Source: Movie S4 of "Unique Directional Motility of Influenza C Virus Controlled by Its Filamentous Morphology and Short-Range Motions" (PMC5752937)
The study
The authors put purified influenza C virus particles on glass coated with bovine mucin, a sialoglycoprotein that acts as a fixed viral receptor, and track single particles. The virus has one spike protein (HEF) that both binds the receptor and, through its esterase, destroys it. Filamentous and spherical particles are compared. No cells are present.

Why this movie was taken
It is one of several example recordings of a filamentous particle of strain Ann Arbor/1/50 (AA), with no antibody added. Imaging is surface reflection interference contrast microscopy (SRICM), without any label: virus close to the glass appears dark on a grey, noisy background, and the dark area reflects contact with the glass. Single panel, 25 to 27 °C, one image every 1 s, played at 100× speed; no clock is printed. Scale bar (black, lower right) 1 µm. Virions longer than 0.5 µm were counted as filamentous.

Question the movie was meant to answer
How do the position, orientation and shape of a filamentous particle on the receptor-coated surface behave over time?

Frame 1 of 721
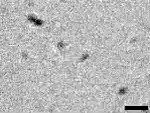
Influenza C virions are resting on a fixed layer of their receptor, and the one in the upper left is clearly elongated: its dark contact patch is about 0.8 µm long even with optical blur, so it probably counts as a filament. Contact seems to run along most of its length, as expected if it lies flat, held by many HEF trimers at once. The patch is darkest toward its lower end and along the middle, perhaps where the virion sits closest to the glass. Smaller, rounder patches nearby could be spherical virions, short filaments or particles touching at one end; one between them is slightly elongated and near the 0.5 µm cutoff.

From other work, HEF binds 9-O-acetylated sialic acids, here carried by mucin, and its esterase removes the acetyl group, destroying that receptor. Each bond is weak, but many together hold the virion while individual bonds break and re-form. Cleavage could leave spent receptors beneath the particle and intact ones beside it, biasing new bonds toward fresh surface. With no cells or motor proteins, any sustained directed movement would have to come from such binding and cleavage, or from drift or flow, which should shift all the particles together. One frame shows attachment, not motion; the next will test whether the filament stays, slides, rolls or pivots.

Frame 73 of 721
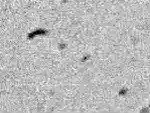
The filament is travelling sideways across the receptor layer and turning as it goes, bound along most of its length for nearly the whole interval. Its middle moves about 0.5 µm in 72 s (about 7 nm/s) and its axis swings by some 45°. The neighbouring particles shift by only about 0.04 µm, so neither stage drift nor a flow sweeping everything along explains this.

The two ends advance unequally. The end farther from the small particles leads throughout, covering about 0.8 µm, while the other stays almost still for a minute. The virion bends around that lagging end, with its middle ahead of both tips, so the envelope is flexible. At about 60 s the lagging end loses contact and a bright patch briefly marks where it had been; within about 10 s it is dark again, roughly 0.2 µm farther forward, and the bow is reversed. That fits a strained tip whose last HEF bonds broke or were cleaved, lifting it off the glass until it rebound ahead.

Broadside travel fits rolling or sideways stepping, with HEF binding intact receptors ahead as its esterase clears those beneath. Contact images cannot show rotation about the long axis, and this single path does not yet exclude a random walk.

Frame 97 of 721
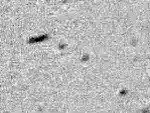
The filament is still crossing the receptor layer broadside, but now it translates with little net turning. It advances about 0.2 µm in 24 s, near its earlier mean speed (roughly 8 to 9 nm/s), with very little movement along its own axis. The advance is uneven: most of it falls in the middle 12 s, followed by a near pause and then a little more. That would suit many HEF bonds holding the virion until enough of them break or are cleaved.

The filament begins this stretch bowed, with its middle trailing its ends, and is nearly straight within about 8 to 12 s. The middle has caught up, so any extra hold there was probably released, letting the flexible envelope relax. Contact remains dark along the whole length.

The neighbours stay in place, again ruling out drift. No clear backward step appears, which favours rolling driven by a receptor gradient over free diffusion, though 24 s is too short to settle this.

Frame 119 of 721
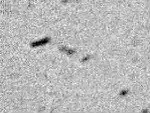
The main filament keeps moving broadside in the same direction, covering about 0.16 µm in 22 s (roughly 7 nm/s), with more of that advance in the first half. It barely turns, ends nearly straight and stays dark along its length, so many HEF bonds are probably turning over without any part of the virion letting go. The distant small particle hardly moves, so drift remains unlikely.

The nearest neighbour changes how it is held. Until now it has been a compact contact with a bright patch beside it, as expected if most of a virion stands off the glass above one attached end. Its contact now shifts slightly, then within about 4 s becomes an elongated patch, roughly 0.7 to 0.8 µm long, that persists, while the bright patch disappears. One end of the new patch lies where the compact contact was, so this was probably a filament tethered near one end that tipped down, allowing HEF along its side to reach receptors. A second virion landing beside it is less likely. Its weaker contrast suggests looser or more distant contact than the main filament's. The next neighbour stays short, elongated and in place.

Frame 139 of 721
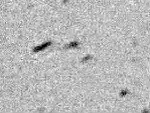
The main filament continues broadside in the same direction, advancing nearly 0.2 µm in 20 s (roughly 9 nm/s). It moves more evenly than before, turns only slightly and stays dark along its length, so HEF bonds are probably released and replaced all along the virion, with no single anchor holding it back.

The nearest neighbour is now mobile too. Its far end sweeps steadily in one direction while the end nearer the main filament holds almost still, so the virion pivots through some 30°. Toward the end of the interval the contact pales near the pivot and darkens toward the far end, but a faint link still reaches the pivot. Moving as a unit favours one filament tipped onto its side over two virions. Probably the tethered end rides slightly higher on a few remaining bonds, while HEF along the outer part makes most of the contact and rebinds as it sweeps.

The two filaments shift in roughly opposite directions and the distant particle stays put, strong evidence against flow or drift. The neighbour's swing could still be random.

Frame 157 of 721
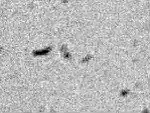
The nearest neighbour behaves like a filament tethered at one end. Its far end first keeps sweeping away from the main filament's direction of travel, so that since it tipped down it has turned by some 70° in one direction over about 40 s. Its contact then thins and pales, probably as HEF bonds are lost along its side. Within about 3 s it flips back through roughly 110°, and the far end regains dark contact on the opposite side. The end next to the main filament occupies the same place before and after, so a few bonds there probably persisted throughout. The slow, one-way sweep could be bond-by-bond stepping of the outer part around its tether; the abrupt reversal looks like thermal swinging and rebinding once that outer contact was lost.

The main filament, by contrast, advances steadily broadside by about 0.2 µm in 18 s (roughly 10 nm/s), still dark along its length. Its end near the neighbour moves farther, turning the axis by about 10°, although its tip remains bent back. Contact along the whole side probably makes motion persistent, whereas a single tether lets a virion move only in arcs and flips. The two other small particles hold position.

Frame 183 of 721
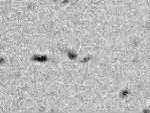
The main filament keeps moving broadside in the same direction at an even pace, covering nearly 0.3 µm in 26 s (about 11 nm/s), even as it loses part of its hold. Its bent-back tip nearest the neighbour stays in dark contact for about 13 s, then drops out within 4 s, leaving contact about a fifth shorter and the axis turned some 20°. A bright patch lies briefly where the tip had been; in interference contrast this suggests that it lifted off the glass rather than that the virion shortened. HEF bonds at this trailing tip probably broke under bending strain or were cleaved, while the rest of the side kept stepping or rolling.

The neighbour's far end loses contact almost completely, then regains it within about 4 s, farther from the main filament. Only faint contact persists near its other end, supporting the idea of a weak tether with swinging and rebinding. The two other small particles stay in place.

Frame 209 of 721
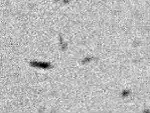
The main filament regains the hold it had lost while still advancing broadside in the same direction, by about 0.27 µm in 26 s (roughly 10 nm/s). Its contact stays short for the first 9 s, then lengthens by roughly a quarter, mostly at the end that had lifted, and this longer contact persists. This supports lifting of the tip rather than shortening of the virion. The tip lands slightly ahead of the rest, so the axis turns by less than 10°; HEF there probably rebound on receptors not yet cleaved. Motion continues through both loss and recovery, so the tip is neither the motor nor the only anchor.

The neighbour sweeps again in the same sense as before, turning by some 25° about its tether over about 15 s while its far end keeps a dark contact. That far contact then disappears within about 4 s, leaving a faint spot about 0.5 µm away, at the same tether as before. A thin extension soon points from the tether in a very different direction. So this is the same loosely tethered filament: when its outer bonds fail, the body lifts, swings round and briefly touches down again. The other small particles stay in place.

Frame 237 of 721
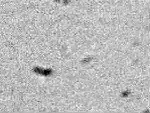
The main filament keeps travelling broadside in the same direction, about 0.27 µm in 28 s (roughly 10 nm/s, with more than half of it in the second 14 s), and it bows again with its middle leading and both ends trailing, as it did during the first minute. The curve is clear by about 14 s and persists to the end. The ends are probably held longer by HEF bonds that are slower to break or be cleaved, while the middle steps or rolls ahead; either way, the flexible virion need not move as a rigid rod. Its dark contact also shortens by about 10%, mostly at the end farther from the neighbour. Bending explains part of this, and slight lifting of that end may explain the rest.

The neighbour's thin extension disappears within 5 s, leaving a faint, flickering spot at its tether. It is probably held by very few bonds with most of its body off the glass. The other small particles stay put.

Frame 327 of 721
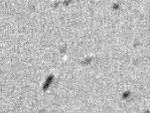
The main filament now pivots, turning its axis by about 70° in 90 s. Its end nearer the neighbour holds almost still for the first minute, while the far end sweeps roughly 1 µm around it and the middle advances only about 0.5 µm. The turning is uneven: after a slow start, about 30° comes within some 8 s near the 50 s mark. It nearly stops in the last 15 s, when the held end also creeps forward. HEF bonds there probably turned over more slowly while the far end kept rolling or stepping onto intact receptors. The bow relaxes as the far end catches up, and uneven hold has steered the virion, since broadside travel now points in a new direction. In these last 15 s its contact also pales and shortens by about 15%, while the distant particle keeps its contrast, so its hold on the surface has probably weakened.

The neighbour keeps its faint spot, with a bright patch appearing first on one side, then another, as expected of a lifted body swinging on a tether. Near the field's upper edge one compact virion makes firm contact for about 50 s and then nearly loses it, while another moves in from beyond the edge. The distant particle stays almost put, so drift is small.

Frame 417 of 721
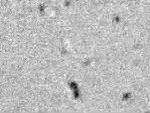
The main filament now takes large pivoting steps, swapping which end holds it. Within about 4 s of the start, its end nearer the neighbour swings while the opposite end stays put, turning the axis by some 60°, and full dark contact returns. About 25 s later that anchor lets go: contact shrinks to a compact spot at the end that had swung, ringed on one side by a bright fringe as expected of a body raised off the glass, and this persists for at least 15 s. Near 50 s the filament drops flat again within about 4 s beside that spot, at roughly right angles to its previous pose. Its recovered length indicates tipping, not shortening. HEF bonds at one end probably held while those along the side broke or were cleaved, leaving the lifted body free to swing and rebind.

These pivots account for most of its roughly 1.2 µm net travel. Afterwards it resumes mainly broadside movement at about 11 nm/s, flexing as its ends trail.

Near the field's upper edge, several compact virions appear, disappear or wander, one changing direction. The distant particle hardly moves, so this is not drift.

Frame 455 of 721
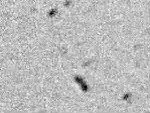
The main filament keeps stepping or rolling broadside, its speed largely unchanged after the pivots: its middle advances roughly 0.4 µm in 38 s (about 11 nm/s) at a fairly even pace. The end farther from the faint virions ahead moves more, turning the axis by some 15°. Dark contact persists along the whole side, so HEF bonds are probably turning over all along the virion without a lasting anchor. Its slight bow, middle leading, flattens partway through but does not vanish. Pivots can therefore redirect the filament without ending its persistent travel.

Compact virions near the upper edge behave differently. A second contact appears within 6 s where a bright patch had been, probably a lifted virion touching down, and it then holds still. The contact beside it moves about 0.5 µm away over the next 20 s or so and fades, so two particles are likelier than one filament. Another virion farther along loses nearly all contact. The distant particle shifts only with the slight common drift, which is far too slow to explain any of this.

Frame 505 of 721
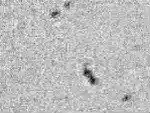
The main filament keeps rolling or stepping broadside at its usual pace, advancing about 0.5 µm in 50 s (roughly 10 nm/s) with no long pause, backward step or new pivot. Its axis turns by less than 10°, and the bow seen at the start relaxes gradually over about 40 s as the ends draw level with the middle. Contact stays dark along its length, so HEF bonds are probably released and replaced at similar rates at both ends.

This course brings its upper end up to the faint virion ahead. That virion's contact shortens early, but it stays where it is, and the filament reaches it in the last 6 s or so. Optical blur prevents telling whether the envelopes touch, and the filament has not visibly slowed yet.

Near the upper edge, the virion that had just lost contact probably regains it within 0.2 µm of the same place: a dark spot appears, pales within 9 s and is gone 8 s later, as expected with few bonds. The distant particle moves only with the slight common drift.

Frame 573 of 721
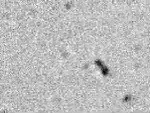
The main filament meets the faint virion, appears to be held up at that end, and then gets past it. For the first 40 s or so the merged contact hardly advances there while the far end keeps rolling or stepping, turning the axis by roughly 15 to 20°. Shared receptor depletion, steric contact or slower HEF bond release could explain this hold, although blur merges the two contacts and hides the filament's own tip. The joined end then pales, and by about 48 s the filament's contact is short and separate from a faint spot left behind. Over the next 20 s it regains length and turns back about 20°, so its tip probably lifted and rebound ahead.

The spot lies nearly where the faint virion was before, so that virion was passed rather than dragged along. The encounter barely affects overall travel: the filament's middle advances about 0.7 µm in 68 s (roughly 10 nm/s).

Near the upper edge, one compact virion loses nearly all contact within 11 s. The nearest neighbour, still a weak contact at its old tether, darkens and lengthens for about 10 s and then fades back, so its lifted body probably touched down again briefly. The distant particle moves only with the slight common drift.

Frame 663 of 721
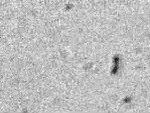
The filament pivots away from the virion it has just passed, then resumes rolling or stepping broadside. For the first 45 s the end farther from that virion barely moves, while the end that had been held up sweeps roughly 0.45 µm ahead, turning the axis by about 50°. HEF bonds at the slower end probably turned over less quickly, and the freed end may have met denser intact receptors. Midway through, the filament bows with its middle leading, so the flexible envelope bends as its two ends are held back unequally.

The holding end then releases and both ends advance together about 0.4 µm in 45 s, returning the filament to about 8 to 9 nm/s after its middle had slowed to about half that. Contact stays dark along its length, so this pivot needs no tipping off the glass, unlike the earlier large ones.

The passed virion stays behind as a faint, changeable contact, probably loosely held, and the nearest neighbour keeps its weak contact at the tether, flickering but not lost. The upper-edge and distant particles move only with the slight common drift.

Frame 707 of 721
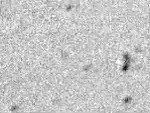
The main filament keeps rolling or stepping broadside on the course set by its last pivot, its middle advancing about 0.45 µm in 44 s (roughly 10 nm/s) with no long pause. Its axis ends at almost the same angle. About halfway, its lower end trails and the virion bows with its middle leading. That tail then pulls in and contact extends slightly at the upper end, so the filament also shifts 0.1 to 0.2 µm along its length. HEF bonds probably broke or were cleaved at the lower tip while new ones formed at the other. Contact otherwise stays dark along the whole side.

A compact virion at the lower edge moves about as fast in nearly the opposite direction (roughly 0.5 µm) while the upper-edge and distant particles hardly move. That again excludes drift as the cause, and shows that steady motion is not unique to this filament. Both weak contacts behind the filament still flicker in place.

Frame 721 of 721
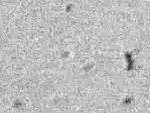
The main filament ends the movie still rolling or stepping broadside at about 10 nm/s, its middle advancing roughly 0.15 µm in 14 s. Its lower end goes more than twice as far as its upper end, mostly in the first 9 s, so the axis turns by 15 to 20°. HEF bonds at the trailing lower end probably broke or were cleaved, letting it catch up and pass. Contact stays dark along the side, so this turn needs no lift.

The compact lower-edge virion now curves away from its earlier heading: it moves about 0.2 µm, first away from the edge and then partly along the filament's own direction. Its contact pales for only a moment near the middle of the interval. So its motion, though steady over tens of seconds, also turns. The upper-edge and distant particles hardly move.

Over 12 minutes the filament keeps travelling persistently, with pivots and bends redirecting it. Binding and receptor cleavage together would explain this, but the movie does not test the esterase directly.

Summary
HEF bonds hold the filament along its side, and their turnover lets it roll or step across the mucin. Known receptor cleavage by HEF could bias new bonds forward, but this was not visible. From 0 to about 236 s the filament travelled broadside, usually at 7 to 11 nm/s. Its lagging tip lifted and rebound farther ahead at about 60 to 72 s and again at about 170 to 197 s. Between about 240 and 416 s, uneven hold at its ends produced large pivots, two of them completed within about 4 s, and for some 15 s only a compact contact remained. Its course turned by about 125°. It then travelled broadside again, passed a weakly held virion (about 505 to 570 s), pivoted back by some 30° of course and was still moving at 720 s.

Particles that look stationary within any one interval share a slow drift of 0.6 to 0.7 nm/s, about 0.45 µm over the whole movie. It is far too small to matter, since the filament moved about 4 µm net after correction. An upper-edge virion already lay at the border in the first seconds and was carried farther into view by this drift.

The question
The movie answers the question clearly for this one filament. Its position changes persistently, mostly perpendicular to its long axis: at frames 139 and 237 it lies across its first course, and at 721 across its final course, roughly perpendicular to the first. Its orientation changes gradually and also in abrupt pivots (frames 327 to 417 and, more slowly, 573 to 663). Its shape changes reversibly between straight and bowed (1 to 97, 237), and its contact shortens and recovers (61 to 73, 173 to 209), which fits lifting rather than lost length. Most of the time it stays bound along its side.

Rolling cannot be told from sideways stepping, and the cause is not tested. Two companion recordings of AA filaments, one nearly straight and one turning often, also show travel close to perpendicular to the axis, and faster (about 15 and 26 nm/s against about 10 here). Broadside travel is therefore not peculiar to this particle, though three chosen examples cannot show how typical it is.

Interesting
1. The filament often bows with its middle leading (most of the first minute, then frames 237, 455, 597 and 685). Its ends may release bonds more slowly or feel more resistance; a matrix or HEF difference at the ends is possible. I am confident of the bow, not the cause. Tracking local curvature and imaging labelled HEF along filaments would test this.

2. The nearest neighbour, probably a filament about 0.8 µm long, stayed tethered at one spot for 12 minutes: after drift correction its weak contact lies within about 0.1 µm of the same place throughout. While its side was down (about 110 to 200 s) it swept slowly around the tether, twice in the same rotational sense, separated by an abrupt flip back. A few long-lived bonds may allow swinging without travel. I am fairly confident of the tether, less so that the sweeps are directed. Labelling the whole virion and following it continuously would settle this; an esterase inhibitor would test whether cleavage limits tether lifetime.

3. The distant compact virion kept dark contact for 12 minutes and moved only with the drift. It may have less esterase activity, too many bonds, or nonspecific attachment. I am confident it was immobile, unsure why. Adding esterase from solution, using receptor-free glass and measuring virion length by electron microscopy would separate these.

